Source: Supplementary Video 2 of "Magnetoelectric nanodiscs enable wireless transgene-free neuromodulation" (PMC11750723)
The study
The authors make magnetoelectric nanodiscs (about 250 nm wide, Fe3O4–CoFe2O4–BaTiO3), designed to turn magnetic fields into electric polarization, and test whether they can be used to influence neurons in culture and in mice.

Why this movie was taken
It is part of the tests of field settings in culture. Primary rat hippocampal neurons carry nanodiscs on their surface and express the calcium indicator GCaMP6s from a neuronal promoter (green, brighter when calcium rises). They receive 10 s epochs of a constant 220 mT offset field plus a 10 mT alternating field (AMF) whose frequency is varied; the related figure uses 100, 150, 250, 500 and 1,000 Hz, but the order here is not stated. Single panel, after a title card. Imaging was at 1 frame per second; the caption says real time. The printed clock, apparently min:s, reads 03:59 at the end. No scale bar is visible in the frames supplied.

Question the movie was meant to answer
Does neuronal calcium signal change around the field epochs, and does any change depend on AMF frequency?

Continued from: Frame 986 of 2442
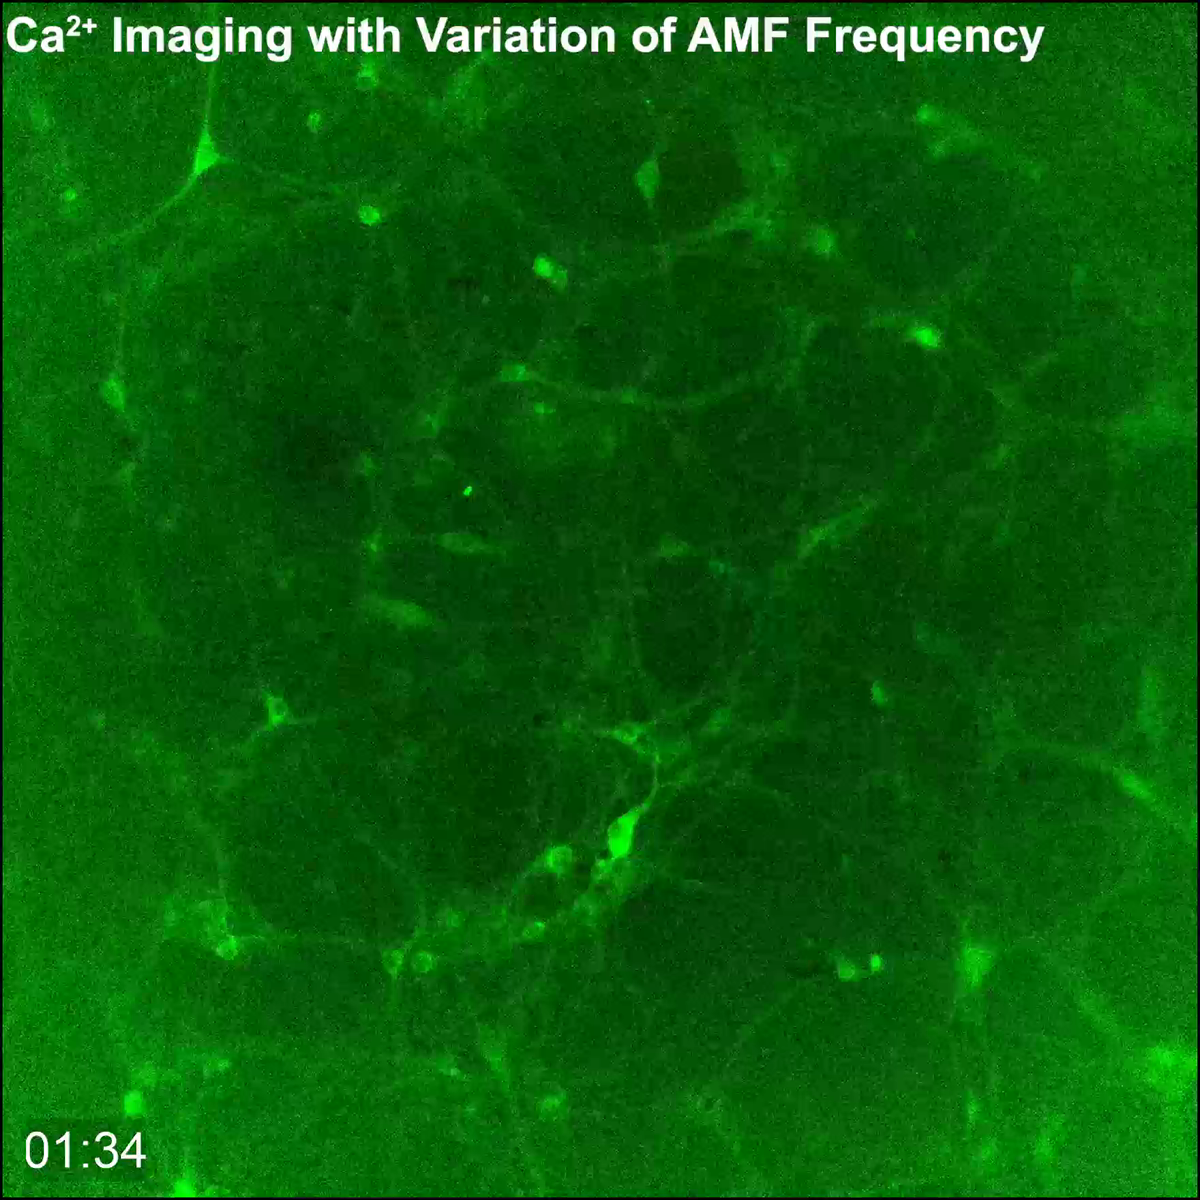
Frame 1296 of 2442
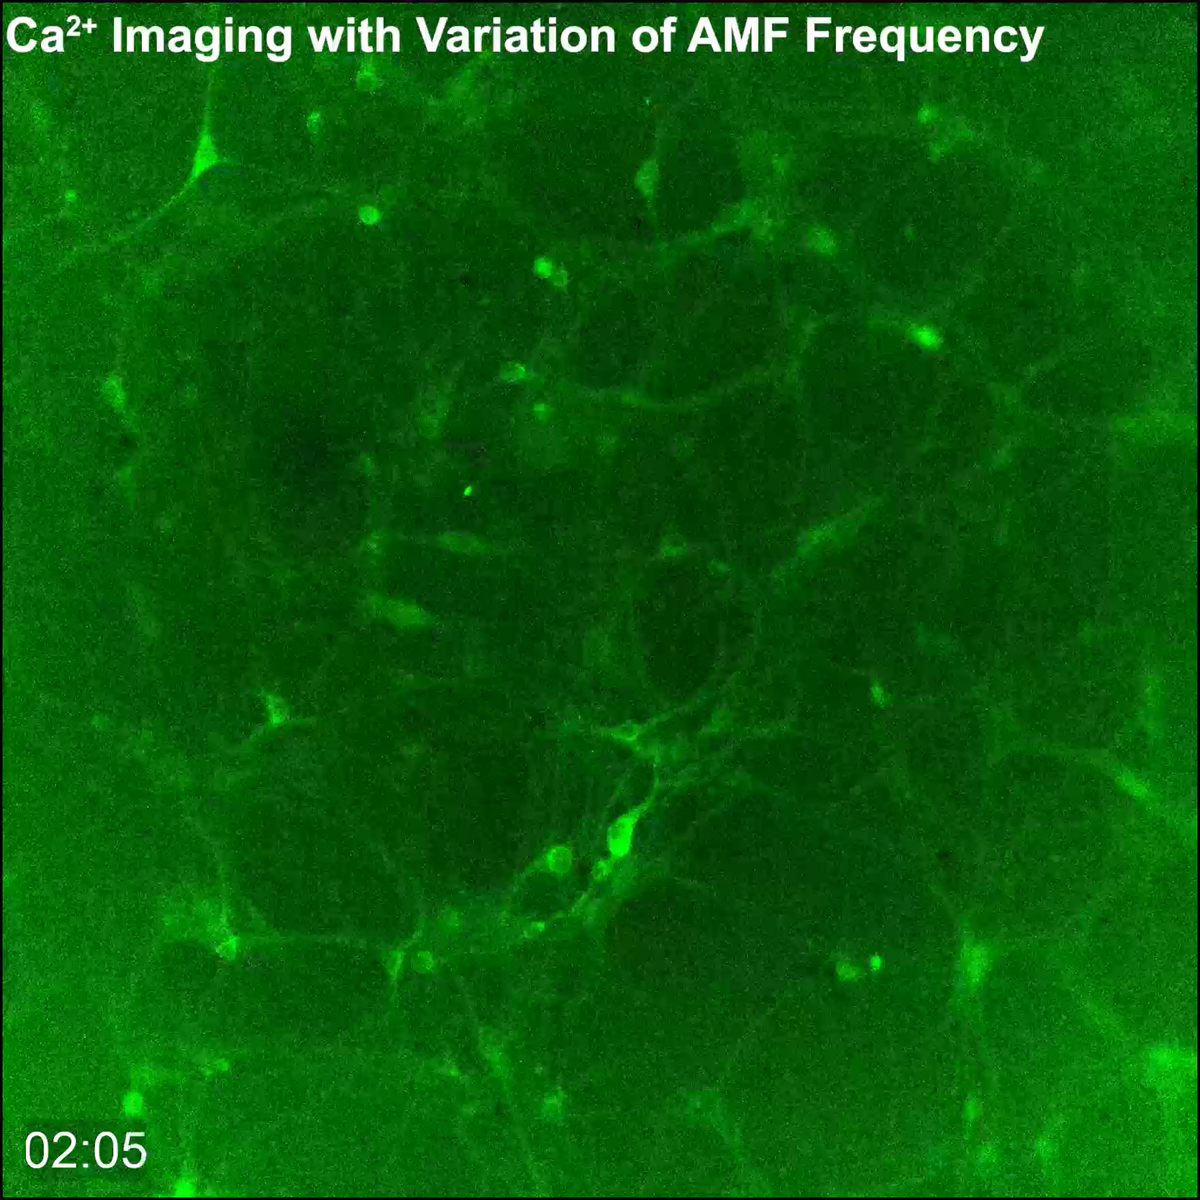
The network stays at rest through the 250 Hz epoch, the third setting without network recruitment. GCaMP6s holds its level in somata and processes in every second from 01:35 to 02:05, including the whole epoch (01:50–02:00) and the first seconds after it. The cells that burst at the start remain dim, and small differences among the rounded central neurons are no larger than those before the field.

Faster cycling should make a polarized shell push more charge per second, but it also leaves each half-cycle less time to charge the membrane. If polarization amplitude is unchanged, these effects could largely offset each other, so 250 Hz need not depolarize neurons much more than 100 Hz. That is a guess; smaller voltage changes would not show here.

The frequencies have risen in order so far, so any later response could also reflect accumulated exposure or time.

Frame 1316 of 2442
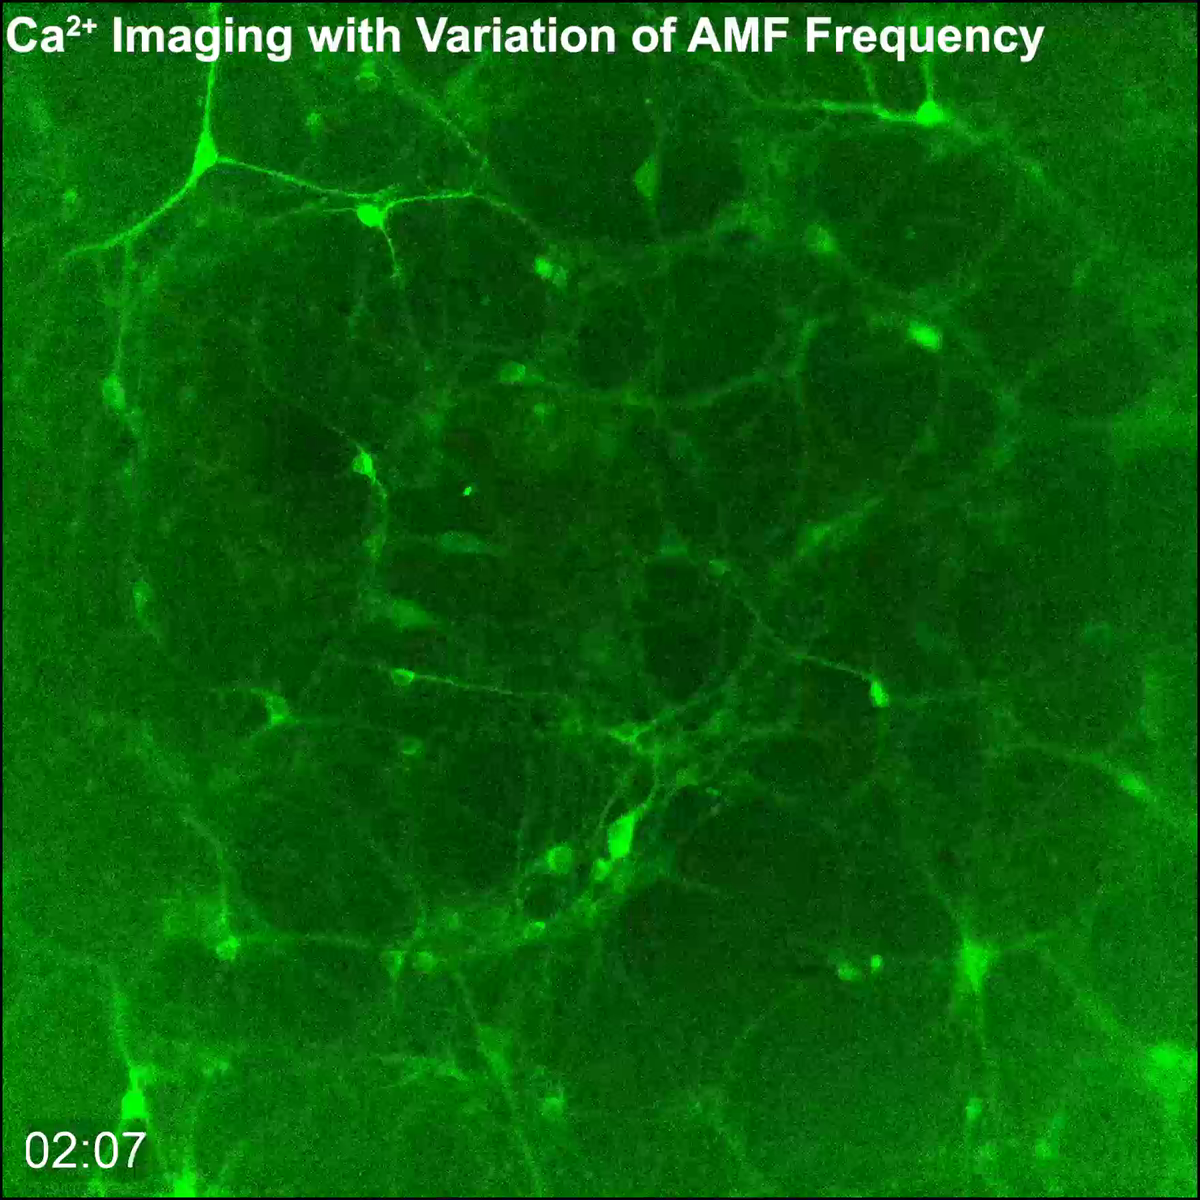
The network fires a second synchronized burst, with calcium jumping in scattered neurons and their dendrites between 02:06 and 02:07. GCaMP6s brightens in the triangular upper-left neuron, which had stayed out of the first burst, in its rounded neighbour, whose branches now stand out, in the upper-right multipolar cell, in a neuron right of centre and in smaller neurons farther down. The tapered central neuron changes little. A focus shift may sharpen some outlines, but cannot easily explain such selective gains in bodies and branches together.

Recurrent excitatory synapses probably let a few spikes ignite the rest well within a second, too fast to show who led.

No field is marked, and the 250 Hz field ended during 02:00. The six quiet seconds after it argue against direct, cycle-by-cycle drive by the nanodiscs. A delayed rebound or slow build-up remains possible, but most of the cells that burst at the start, before any field, fire again here, so spontaneous activity is simpler. The next epoch follows a fresh burst.

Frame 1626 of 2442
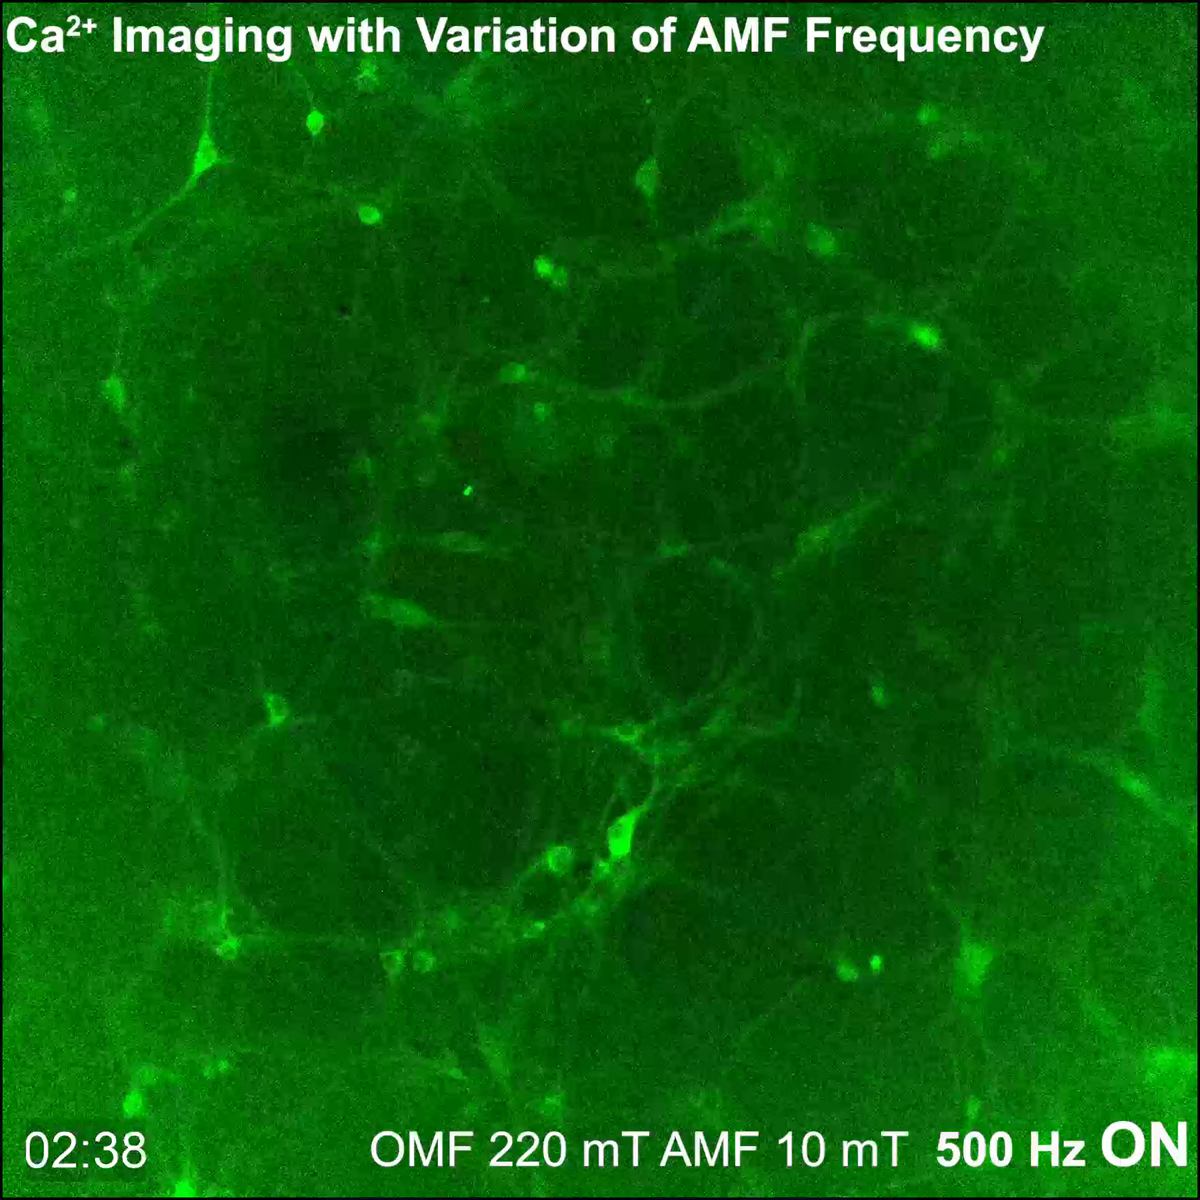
The neurons clear the calcium from their second burst and settle back to rest before the 500 Hz epoch, which has not recruited the network. By 02:12 GCaMP6s has largely faded from the dendrites, while some bodies, such as the upper-left neuron's rounded neighbour and the neuron right of centre, dim more slowly. Thin dendrites have more membrane per volume, so pumps and exchangers probably empty them sooner.

The 500 Hz field comes on during 02:30, and the cells that burst together stay dim to 02:38. One exception is a small cell beside the upper-left neuron: it rises steeply at 02:34–02:35, about four seconds into the field, filling its body and several processes, and is already fading by 02:37. It had taken no part in either burst. A nanodisc could have brought it to threshold, but a lone spontaneous event fits too, as with the two cells that fired at a similar delay during 100 Hz.

The network burst ended over 20 s before this epoch, so lingering synaptic depression or afterhyperpolarization might still damp recruitment, though much of it has probably recovered.

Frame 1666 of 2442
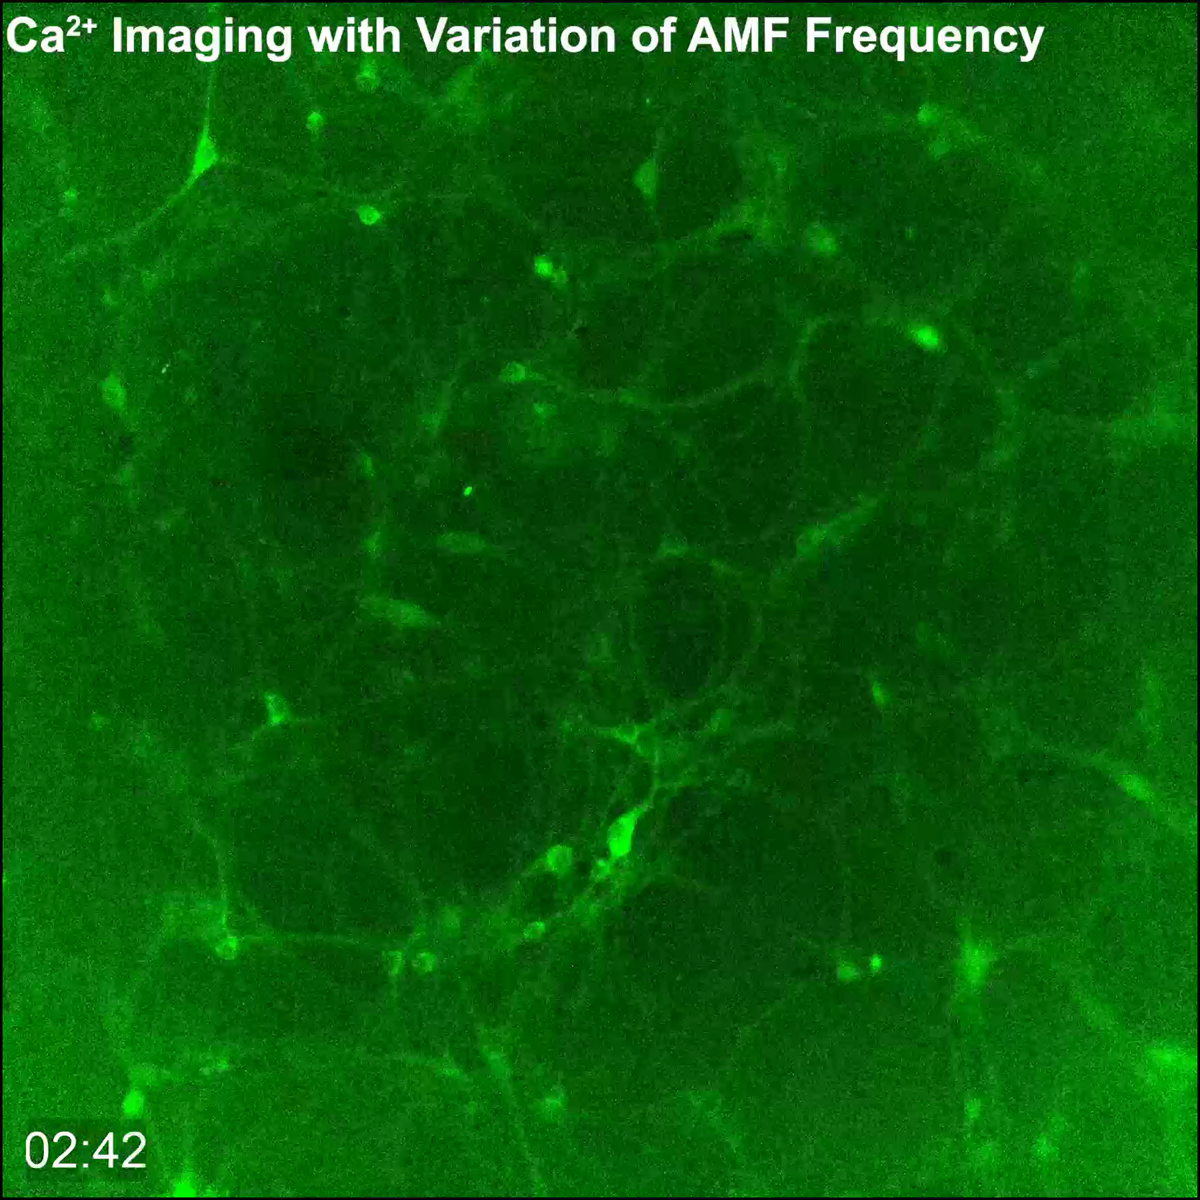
The network completes the 500 Hz epoch without joining the one active cell, whose calcium load is now being cleared. GCaMP6s in the small neuron beside the upper-left cell falls through every second from 02:38, and by 02:42 only a faint rim remains around its body and its process has dropped out of view. That smooth decay fits a brief burst of spikes followed by pumping and sodium–calcium exchange. It is already falling while the field is still on, until during 02:40, so the nanodiscs were not holding this cell in sustained firing.

The upper-left neuron, its rounded neighbour and the tapered central cell keep their levels, so the lone event did not spread; its synaptic output was probably too weak to bring them to threshold. Some thin processes look clearer at 02:42, but with no matching rise in cell bodies, a slight focus shift is likelier than calcium entry.

A delayed response remains possible in the coming seconds, given that the second burst began shortly after the 250 Hz epoch.

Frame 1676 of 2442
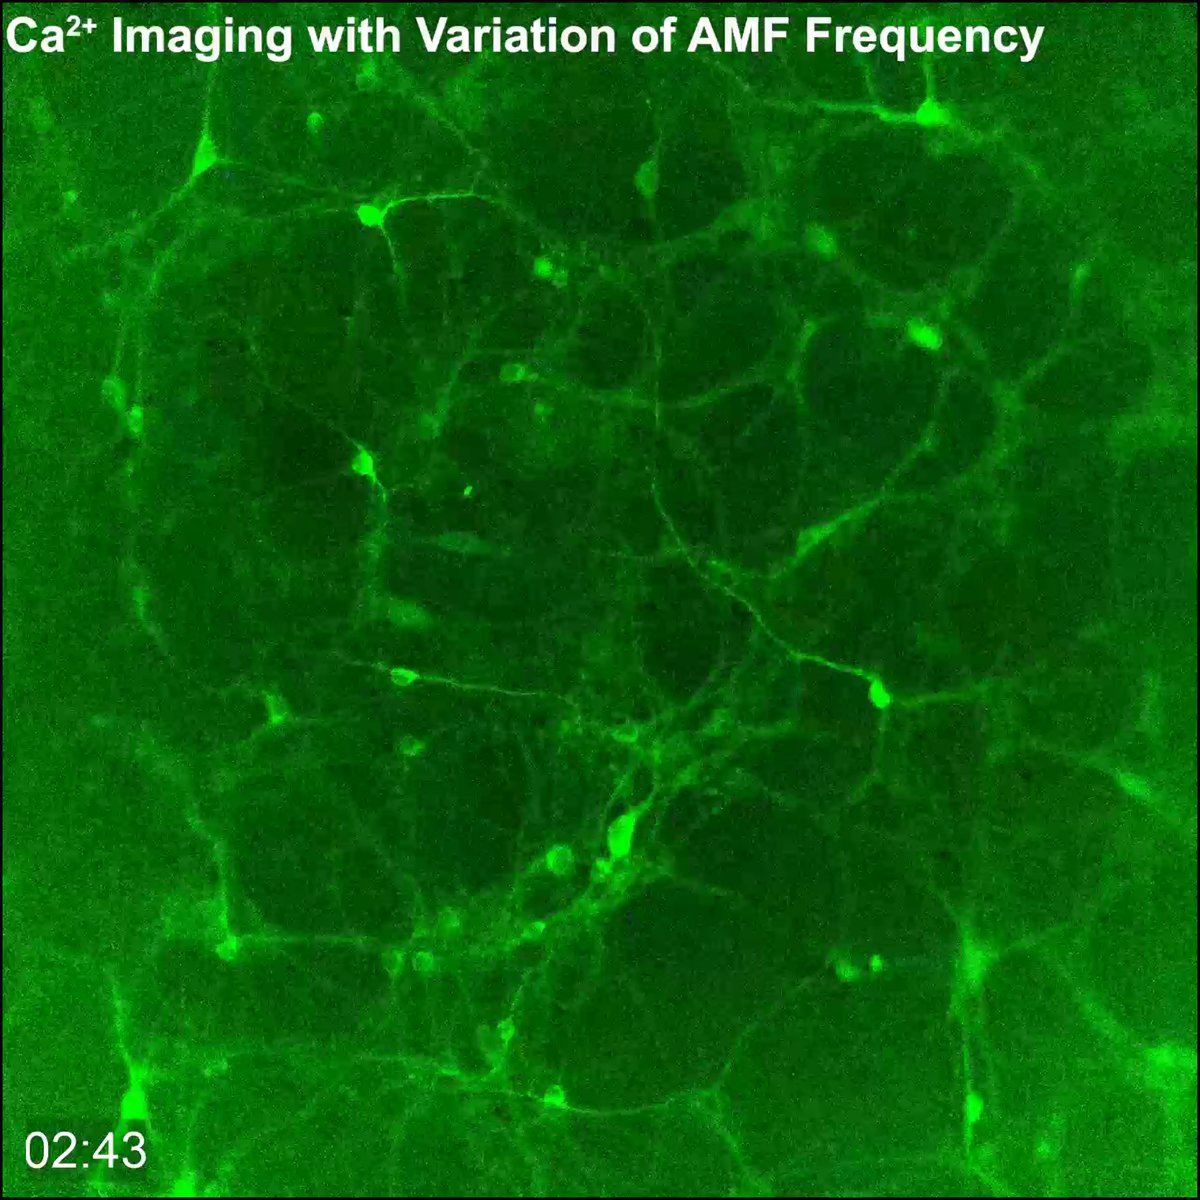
The network fires its third synchronized burst, with calcium rising within one sampling step in cells scattered across the culture. GCaMP6s brightens in the upper-left neuron's rounded neighbour, the upper-right cell and a neuron right of centre, filling long stretches of their processes. This suggests spikes invading dendrites and perhaps axons, where voltage-gated calcium channels open. Recurrent synapses probably tie these cells together. The tapered central neuron changes little; a focus shift may sharpen some rims but not explain the selective gains.

The 500 Hz label went off during 02:40, so this burst starts about three seconds later. GCaMP6s usually rises in well under a second, so sensor lag does not explain the delay. The 250 Hz epoch was also followed by a burst within seconds, which makes the case for purely spontaneous timing weaker than I suggested. Rebound after the field ends, or slow build-up of excitability, are candidates, but two coincidences and a burst before any field cannot settle it.

